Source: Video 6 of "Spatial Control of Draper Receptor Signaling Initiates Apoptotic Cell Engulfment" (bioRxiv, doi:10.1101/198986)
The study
The authors express the Drosophila engulfment receptor Draper in cultured Drosophila S2 cells, replace dying cells with lipid-coated beads or flat lipid bilayers, and study how the receptor starts signalling.

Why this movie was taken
It tests an engineered receptor, FRB-EXT-Draper-INT, in which Draper's extracellular part is replaced by FRB. It binds FKBP attached to the lipid surface when rapamycin (1 µM, present here) bridges the two. Live S2 cells carry the receptor tagged with mCherry and Lifeact-eGFP, a reporter of F-actin. Green is presumably Lifeact and magenta presumably the receptor; the legend does not state the display colours. The view is a single merged panel, apparently TIRF, showing only what lies within about 200 nm of the surface where cells settle. The legend's title and the related figure say a flat FKBP bilayer, but its text mentions beads, so this detail is unsure. Frames are 65 s apart; the printed clock is in seconds (0 to 3315). Scale bar 5 µm.

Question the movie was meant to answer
How are the engineered receptor and F-actin arranged relative to each other at the contact surface, and does this change over time?

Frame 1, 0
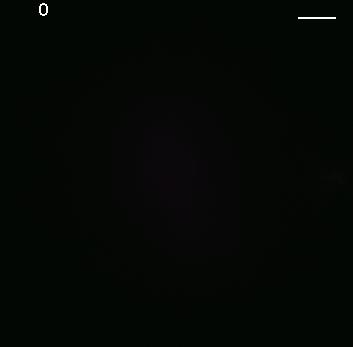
Draper is the receptor that lets fly phagocytes recognise and engulf dying cells. Normally its extracellular part binds ligands such as phosphatidylserine on the corpse; the Src-family kinase Src42A then phosphorylates its tail, and Shark kinase docks there (PMC8092387), leading to actin polymerisation that drives the membrane around the target. In this S2 cell the tail is kept, but recognition is reduced to one bond: rapamycin bridges the receptor's FRB to FKBP on the lipid surface, probably a fluid bilayer. Bound receptors could then diffuse and cluster, and a tight contact may exclude bulky transmembrane phosphatases, favouring phosphorylation. As a working assignment I follow the study's companion movies, not the background's presumption: in both, the receptor takes the display channel presumed here to be Lifeact, and F-actin takes the other.

At the start the cell has probably not yet made a close contact. Evanescent light reaches only about 200 nm, and the frame is almost black; brightening reveals one broad, smooth haze, well over 10 µm across, in the probable Lifeact channel, as expected from a cell hovering over the surface. No receptor cluster, actin ring or spread edge can be resolved. A very faint patch lies well outside the haze, so it is more likely a neighbour or surface debris than part of this cell.

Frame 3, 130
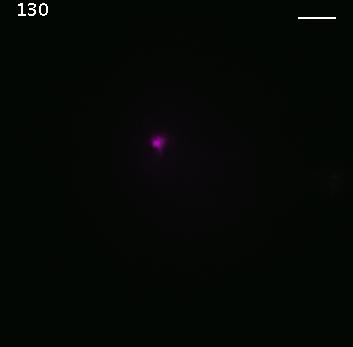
The cell has made its first close contact with the FKBP surface, and F-actin is what appears there first. Within the first 65 s a compact patch of probable Lifeact, roughly 2–2.5 µm across, forms beneath the dim cell body, and at 130 s it is about the same size, so the contact is still small. Probably an actin-rich protrusion or bulge of the cell touched down and probed the surface. The signal alone cannot separate new polymerisation from existing cortical actin simply entering the evanescent field. The patch shifts by about a micrometre, but the faint distant patch moves in the same direction, so at least part of this is drift.

No receptor patch stands out from the weak flecks within the contact, so receptor has not yet gathered to a detectable level. In the study's companion movie of native Draper, receptor and F-actin are described as appearing at the membrane together; here sparse receptor may already be present but too dim to see. The faint distant patch persists without joining the contact, which fits a neighbour or surface debris better than a protrusion.

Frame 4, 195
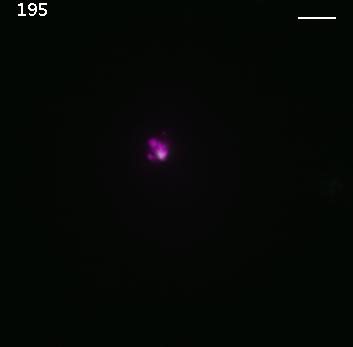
The cell is enlarging its foothold on the FKBP surface, and receptor now gathers inside the actin-rich contact rather than around it. The Lifeact patch widens from about 2 to more than 3 µm in 65 s, more than doubling in area, and breaks into at least three unequal lobes. Several small actin-rich membrane areas may be touching down side by side.

The first clear receptor patch, only about 1 µm across, appears where Lifeact is densest, so the two markers strongly overlap at this moment. Rapamycin bridges probably hold receptors where actin has pressed the membrane close, and more diffuse in and are trapped. F-actin without detectable receptor covers the other lobes, so dense receptor is not a precondition for actin at the contact. The bound tails may have begun to signal to actin nucleators, a step not imaged here, but the order seen fits actin-driven touchdown coming before receptor trapping. No actin ring or smooth spreading edge has formed.

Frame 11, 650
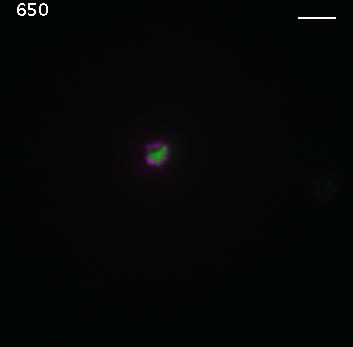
The contact sorts into a persistent receptor core and a restless F-actin border. The receptor patch becomes a compact core about 1.4 µm across by 260 s and about 2.5 µm by 520 s, and it stays. Lifeact, which overlapped the receptor strongly at 195 s, loses its place in the middle and by 520 s is clearly higher around the core than within it. Receptor is probably trapped by its bonds to FKBP, while filaments at the centre disassemble or are excluded. This matches the companion movie of native Draper, where the two markers appear together, then segregate and leave an F-actin hole over the central receptor. T-cell contacts behave similarly: actin flow carries most receptor clusters inward (PMC12936205), though no such transport is resolved here.

The F-actin zone meanwhile spreads to about 5 µm long at 325 s and then shrinks to less than half that area by 650 s. It reaches out on different sides, even making a patch nearly 5 µm away at 390 s that is gone by 455 s. None of these probes carries visible receptor, so the cell tests the surface around its core without extending the receptor zone into the probed area.

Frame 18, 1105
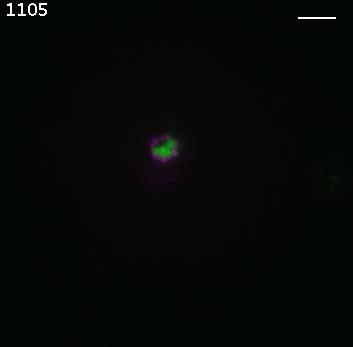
The cell keeps a stable receptor core while F-actin remodels around it. The core persists in every frame, and both its area and total receptor signal rise by roughly a third, so bound receptor is still accumulating. It lengthens to about 3 µm. Its shifts of about 1 µm are shared with the distant patch, so they are drift and the core itself is anchored. By 1040 s it looks mottled, perhaps as receptor subclusters, though uneven membrane contact would look similar. A notch with little receptor persists on one side, probably where membrane stands off the surface.

The Lifeact border pushes out on two sides at 715 s and pulls back by 780 s. At 845 s Lifeact briefly covers part of the core, and by 910 s it is low there again, so F-actin can re-enter the receptor zone but does not stay. A faint patch about 5 µm from the core at 975 s becomes a streak at 1040 s and has almost vanished by 1105 s. It carries no visible receptor, so this looks like actin-driven probing that failed to trap enough receptor for a lasting foothold. The whole contact, about 4 µm wide, has enlarged only modestly.

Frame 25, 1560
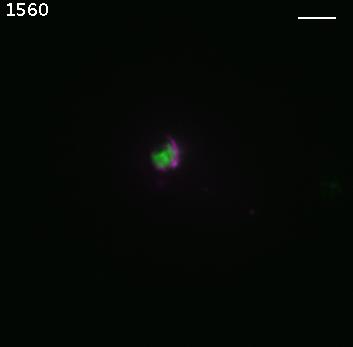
The cell holds its receptor core in place and slowly adds receptor to it, while its F-actin border switches sides from minute to minute. Lifeact extends a lobe and a detached patch a few micrometres out at 1170 s, gone by 1235 s. It then builds a dense lobe with thin spikes by 1430 s, which shrinks by 1495 s, and finally a curved band about 4 µm long along another flank at 1560 s. Probably actin polymerises at one edge, presses membrane onto the surface, then disassembles or lifts away.

The core does not follow these extensions: it stays just over 3 µm long with its notch. Its area and total receptor signal still rise, by about a fifth, so accumulation has slowed rather than stopped. Zipper-like spreading would need receptors to bind along each new protrusion; the protrusions may be too brief, FKBP too sparse, or signalling too weak for that. The markers overlap at the core's edge but remain largely separate.

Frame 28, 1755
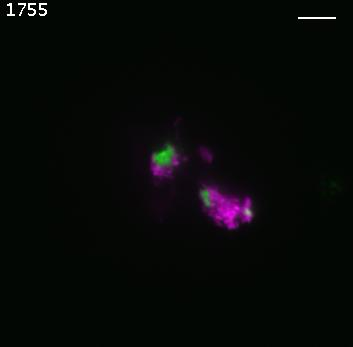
The cell breaks the stall by opening a second, larger foothold. Lifeact sends out a lobe about 2 µm long at 1625 s while a small spot carrying both markers lies beyond it. By 1690 s F-actin has spread along one flank of the old core, and a new contact has formed around a dual-marker focus. By 1755 s that contact is about 7 µm long and densely grainy, while the old contact's actin has shrunk. The new site lies under the broad cell haze that was present from the start, so the same cell is likelier than a neighbour landing.

The far end of the new contact reaches a dual-marker spot faintly present since 1560 s, which hardly moves relative to the old core. The near focus instead shifts about 2 µm away from the old core by 1755 s, so the two foci begin to approach each other. Small receptor-containing attachments thus precede the actin burst, and signalling there could promote it, though a settling cell would press membrane down similarly. Receptor stays confined to these edge foci, so actin spreading outpaces receptor gathering.

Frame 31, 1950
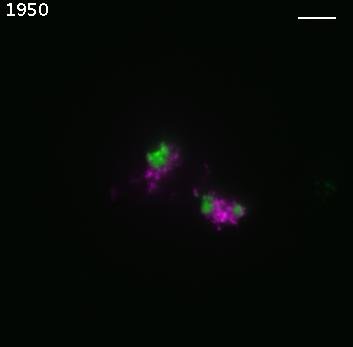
The second contact now repeats the sorting seen in the first: receptor gathers into compact zones while F-actin thins there and draws back. The far focus carries both markers at 1755 s but by 1950 s is a mainly receptor patch about 1.5 µm wide. The near focus also fills out. Receptor thus again concentrates behind actin spreading, so the sequence is repeatable within this cell.

The contact shortens from about 7 to 6 µm, and its two receptor zones close from about 5.8 to 4 µm apart, with grainy Lifeact still dense between them. Most of this comes from the near zone moving outward, away from the old core. It leaves behind a tiny spot carrying both markers where it had first settled. Contracting or flowing actin within the second contact could drag bound receptors over a fluid bilayer, though a shift of the whole attachment could do the same.

At 1820 s, Lifeact strands from the two contacts meet in the gap, and they are mostly gone by 1885 s. This brief bridge favours one cell, but the receptor zones do not join. The old core holds steady while its actin border shrinks by 1885 s and then regrows as scattered puncta.

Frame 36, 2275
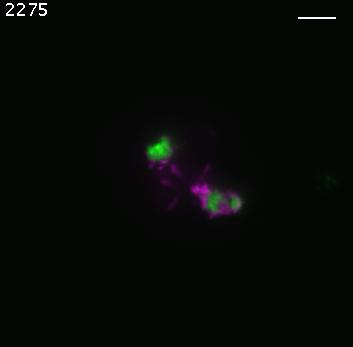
The second contact is consolidating: its two probable receptor zones draw together while F-actin redistributes around them. Their centres approach steadily, from about 4 to 2.7 µm apart over 325 s, and the nearer zone widens slightly to about 2 µm. On the working assignment, Lifeact thins from the dense mass between them into a border around both by 2145 s. Convergence within one contact cannot be stage drift. Inward actin flow or contraction probably drags bound receptors over the bilayer, though the membrane footprint itself may be shrinking.

The old core keeps its size while its actin stays pulsatile. Lifeact nearly vanishes at 2015 s, regrows, then bursts at 2210 s into a streaky fan reaching about 4 µm toward the second contact. By 2275 s only thin, filopodium-like streaks cross the gap, without visible receptor. This burst therefore also fails to extend the receptor zone. Streaks linking the contacts make a single cell somewhat likelier, but no continuous bridge forms.

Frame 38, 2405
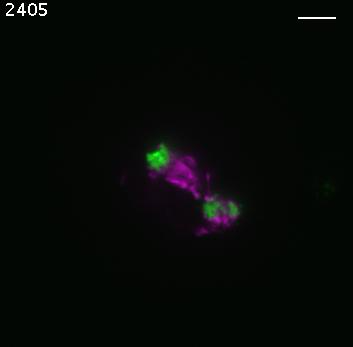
The cell launches another actin burst from the old contact, again toward the second foothold and again without recruiting receptor. On the working assignment, Lifeact beside the old core fades to a faint haze by 2340 s, while the core stays bright, so the actin really disassembled or lifted away rather than the cell leaving focus. By 2405 s a streaky, arc-edged fan reaches about 6 µm, its tip almost touching the second contact. It is probably a sheet of branched and bundled filaments pressed onto the surface. Its return to the same gap after the burst at 2210 s suggests a preferred direction and favours a single cell, though the contacts still do not join.

At the second contact, Lifeact moves from the side facing the old core to the far tip, then to the opposite flank. Its two receptor zones stay about 2.7 µm apart, so their convergence has paused. Stable receptor beside mobile actin argues against bound receptor alone setting where actin assembles.

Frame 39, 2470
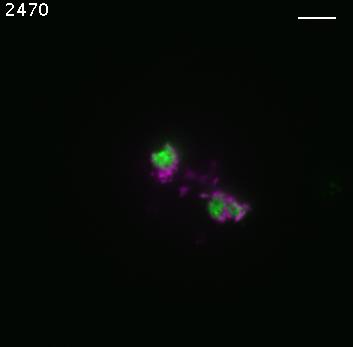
The cell withdraws its advance into the gap and concentrates F-actin beside its receptor zones. On the working assignment, the 6 µm Lifeact fan is gone within one 65 s interval, leaving a few faint specks, while the old core stays bright and notched. The filaments probably disassembled or withdrew, though membrane lifting locally off the surface would look similar. Lifeact reappears as a dense patch against another side of the core and a thin rim along its flank. Receptor fails to fill the vacated area; the small dual-marker spot near where the fan's tip had been is the one left at the near zone's original landing site.

At the second contact, the two receptor zones move only slightly closer, from about 2.8 to 2.6 µm, too little to say that convergence has resumed. Lifeact now lies around and between them and partly overlaps the dimmer far zone. The old core's roughly 0.7 µm shift is matched by the distant patch, so it is drift.

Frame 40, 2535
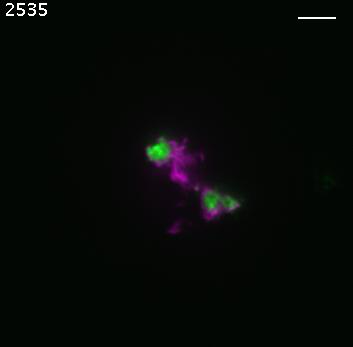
The cell restarts its actin advance into the gap after a pause of about one frame, and this time F-actin bridges it. On the working assignment, the dense Lifeact patch beside the old core is gone, and a branching, streaky sheet about 6 µm long has formed along the flank facing the second contact, densest near its leading end. Fainter Lifeact continues from its tip to the second contact's border, the clearest actin link since 1820 s. After the bursts at 2210 and 2405 s, this third one suggests repeated cycles of assembly and collapse with a preferred direction, and the link favours a single cell. Again the sheet contains no visible receptor.

The small dual-marker spot persists within this link, where the near zone first settled. It is probably a tiny receptor-bearing attachment left behind, and it has not grown into a foothold.

At the second contact, the receptor zones are about 2.5 µm apart, hardly closer than before. Lifeact thins between them and gathers on the near zone's outer side. A new, faint detached Lifeact patch several micrometres away is probably another probe.

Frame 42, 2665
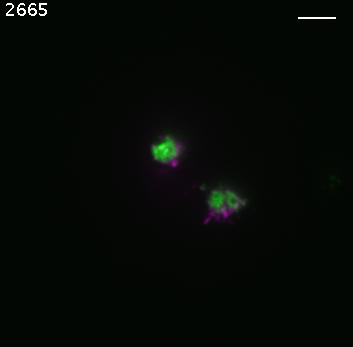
The cell ends its third actin advance, while its old receptor core stays put and rounds up. On the working assignment, the 6 µm Lifeact sheet has shrunk by 2600 s to a grainy patch against the old core, plus a fading fragment near the dual-marker spot. By 2665 s only a small punctum and a faint rim remain, and the detached probe is gone too. The core stays bright, so whole-cell lifting is unlikely; filaments probably disassembled or retracted. Its long-standing notch is filling with receptor, making the core broader without making it longer. Membrane there has probably come down onto the surface and trapped receptor. The dual-marker spot survives without growing, and the shared shift of about 0.8 µm is drift.

At the second contact, Lifeact swings around the far receptor zone as a dense crescent, then becomes a spiky fringe along one side. The two zones edge closer, from about 2.3 to 2.1 µm, but remain distinct. The far zone now resembles a ring with a dim centre, perhaps where membrane stands off the surface or receptor is excluded. Little Lifeact fills that centre, so an actin plug is unlikely.

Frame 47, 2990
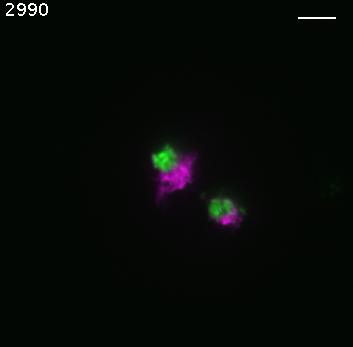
The cell keeps throwing F-actin out from the same flank of the old contact, while its receptor zones compact and fill in. On the working assignment, Lifeact forms only small lobes at 2730 and 2795 s, then a branching sheet nearly 8 µm long at 2860 s. By 2925 s this has drawn back to a border hugging the core, and by 2990 s a denser sheet replaces it. Probably repeated rounds of polymerisation and disassembly drive this, although 65 s sampling cannot give a true period. The sheets still hold no visible receptor. The core keeps its length but its notch is now mostly filled, and its receptor signal is still rising, so receptor accumulates within the old footprint rather than along the new actin.

At the second contact, the receptor zones move from about 2 to 1.5 µm apart and are nearly one mottled mass; the far zone's ring is no longer clear. The far zone is doing the moving, toward a nearly stationary near zone. Lifeact there now stays on the outer side, facing the same way as the old contact's sheet, as one polarised cell could do. The shared shift of about 1.2 µm is drift.

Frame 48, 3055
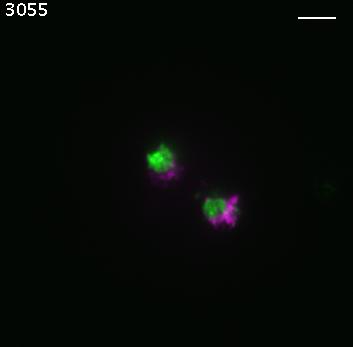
The cell's actin activity shifts between footholds: the old contact's advance collapses while the second contact's grows. On the working assignment, the dense Lifeact sheet beside the old core shrinks within 65 s to a faint patch about 1–2 µm across. The core itself stays bright and about 3.5 µm wide, so filament disassembly or local retraction is again likelier than the whole contact lifting off.

At the second contact, Lifeact expands from a compact outer patch into a jagged, roughly 4 µm band with protruding arms, still mainly on the side away from the old core. This could reflect one cell redistributing a limited actin supply. In most earlier intervals, however, Lifeact at the two contacts rose or fell together, so opposite changes are not a rule and may be coincidence. The band now reaches a small receptor-marker spot already visible at 2990 s, which has barely moved relative to the contact, so this attachment preceded the actin there. Receptor does not fill the band, and the two receptor zones remain nearly merged. The shared shift of about 0.7 µm is drift.

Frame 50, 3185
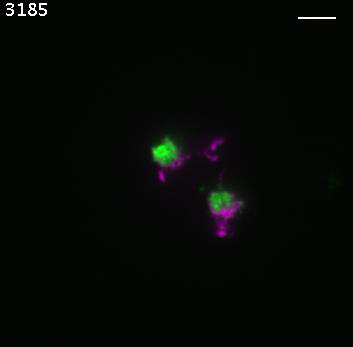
The cell now probes well beyond both footholds with scattered actin contacts, while its receptor zones stay put. On the working assignment, Lifeact beside the old core regrows by 3120 s as the second contact's outer band shrinks. By 3185 s the old border has thinned, and the second contact has swung its actin to another flank, extending a lobe nearly 3 µm long with a dense tip. This alternation is compatible with a shared actin supply, but two frames cannot establish it.

At 3120 s a faint arc leaves the old core, with a detached patch about 7 µm away; by 3185 s the arc is gone and two curved fragments lie there. A thin streak from the second contact points toward them. Probably a protrusion touches down only along parts of its edge, slightly favouring a single cell.

None of these probes visibly carries receptor. Both small receptor-bearing spots beside the second contact persist without growing, and the shared 1 µm shift is drift.

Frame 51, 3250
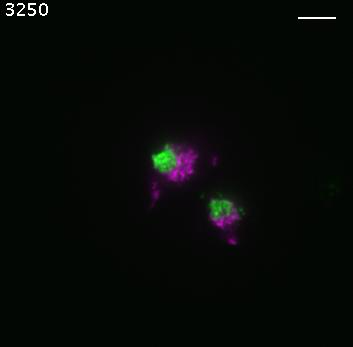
The cell throws another actin sheet from the old contact's habitual flank while pulling back its probe at the second contact. On the working assignment, the thin Lifeact border beside the old core becomes a grainy sheet about 5 µm long and 3 µm wide within 65 s. On another flank a thin, broken Lifeact streak about 4 µm long now trails away from the core. Of the curved fragments further out, only a faint speck remains, so those touchdowns did not become footholds.

At the second contact, the 3 µm Lifeact lobe shrinks to a detached remnant, leaving a thinner band along the receptor zones. Actin at the two contacts has mostly shifted in opposite directions since 2990 s, but before that it usually rose or fell together. A shared, limited actin supply is therefore not supported by the movie as a whole; the cell probably switches each foothold's actin on and off locally.

The sheet holds no visible receptor, and the old core stays compact. One receptor zone at the second contact again looks ring-like, but sharper focus may explain that. Both small receptor-bearing attachments persist, and the shared shift of about 1 µm is drift.

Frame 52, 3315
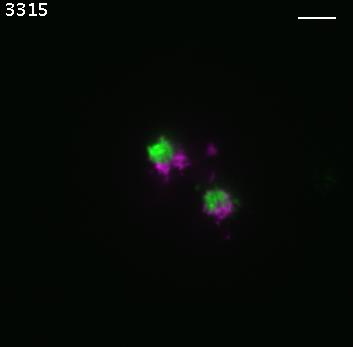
The movie ends as it has run for most of an hour: the cell's actin advance collapses while its receptor zones hold. On the working assignment, the 5 µm Lifeact sheet breaks within 65 s into two lobes, each about 2 µm across, at the old core's edge, and the thin streak on the other flank is gone. The core stays bright and about 3.3 µm wide, so filament disassembly or local retraction is again likelier than detachment. It ends as a rounded patch, its early notch filled, with about twice the receptor signal it had at 1105 s.

A small Lifeact patch beyond the sheet outlasts it and brightens, and a faint streak appears in the gap, neither with visible receptor. At the second contact, Lifeact does not expand and its detached remnant fades, so actin falls at both contacts at once. The two receptor zones there are now almost one mass.

Receptor and F-actin thus finish as neighbouring zones overlapping mainly at their borders, as in the companion movie of native Draper. Whether receptor signalling drives these bursts or the clearing of F-actin from the cores remains untested here.

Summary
Draper normally binds dying cells; Src-family phosphorylation and Shark then link its tail to actin-driven engulfment. Here rapamycin bridges the receptor's FRB to surface FKBP. I take the persistent marker as receptor and the fleeting one as Lifeact, reversing the background's presumption. The study's companion movies support this: native Draper forms the same kind of core over an F-actin hole, and the bead movie of this engineered receptor uses the same display order.

At clock 0 the cell hovers without a resolved contact. A small F-actin-rich contact appears within 65 s, receptor gathers inside it at 195 s, and by 520 s it has sorted into a compact receptor core with a changing F-actin border. The core reaches about 3–3.5 µm in length by 1105 s and grows little longer, but its notch fills and its receptor signal about doubles by 3315 s, probably because bound receptor keeps being trapped. A second foothold, probably of the same cell, opens at 1690–1755 s. Its receptor forms two zones, about 7 µm apart at 1690 s, 4 µm at 1950 s and 1.5 µm by 2990 s. Meanwhile the old contact repeatedly extends and loses actin sheets from one flank (2210–3315 s). F-actin briefly links the contacts (1820, 2535 s), but the receptor cores neither expand into the sheets nor fuse across the gap.

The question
Receptor and F-actin occupy neighbouring zones, overlapping mainly at borders, and their arrangement changes. Strong early overlap (195 s) gives way to a core with an actin border (520–1105 s), apart from a brief return of Lifeact at 845 s, then to a one-sided arrangement, with actin sheets beside stable receptor (2405, 2990 s). By 3315 s the sheet has collapsed to lobes, but the receptor zones remain. The second contact sorts similarly between 1755 and 1950 s, though incompletely.

The engineered receptor therefore reproduces the segregation and central F-actin depletion of native Draper, but in smaller contacts: the native-receptor cell spreads to about 16 µm around a core of about 5 µm. With one cell each and different ligands, that difference is only suggestive. The marker assignment is well supported by the companion movies but not stated in this movie's legend, and one movie cannot show that receptor signalling drives the actin changes.

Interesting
1. Actin sheets recur on the same flank (2210, 2405, 2535, 2860, 2990, 3250 s). This could be a locally excitable actin network or ordinary cell polarity. A limited actin supply shared by the two contacts is not supported, since until 2990 s their actin more often rose or fell together. Image every few seconds, with and without rapamycin, Src-family inhibition or Arp2/3 inhibition, and with a signalling-dead receptor tail.

2. The second contact's receptor zones converge, first as the near zone moves away from the old core (1690–1950 s), later as the far zone moves in. Actin flow or contraction may drag bound receptors, or the membrane footprint may shrink. Convergence is well supported, the mechanism only moderately. Track single receptors, add latrunculin or inhibit myosin II, and compare fluid with immobile FKBP surfaces.

3. A tiny dual-marker spot (1560 s) preceded actin spreading at the second foothold, whereas other receptor-bearing spots persisted without growing, one of them where the near zone first landed. Expansion may require a threshold of receptor or signalling; confidence is low, given so few spots. Vary FKBP density, count receptors per spot, and image a Shark or phosphotyrosine reporter.

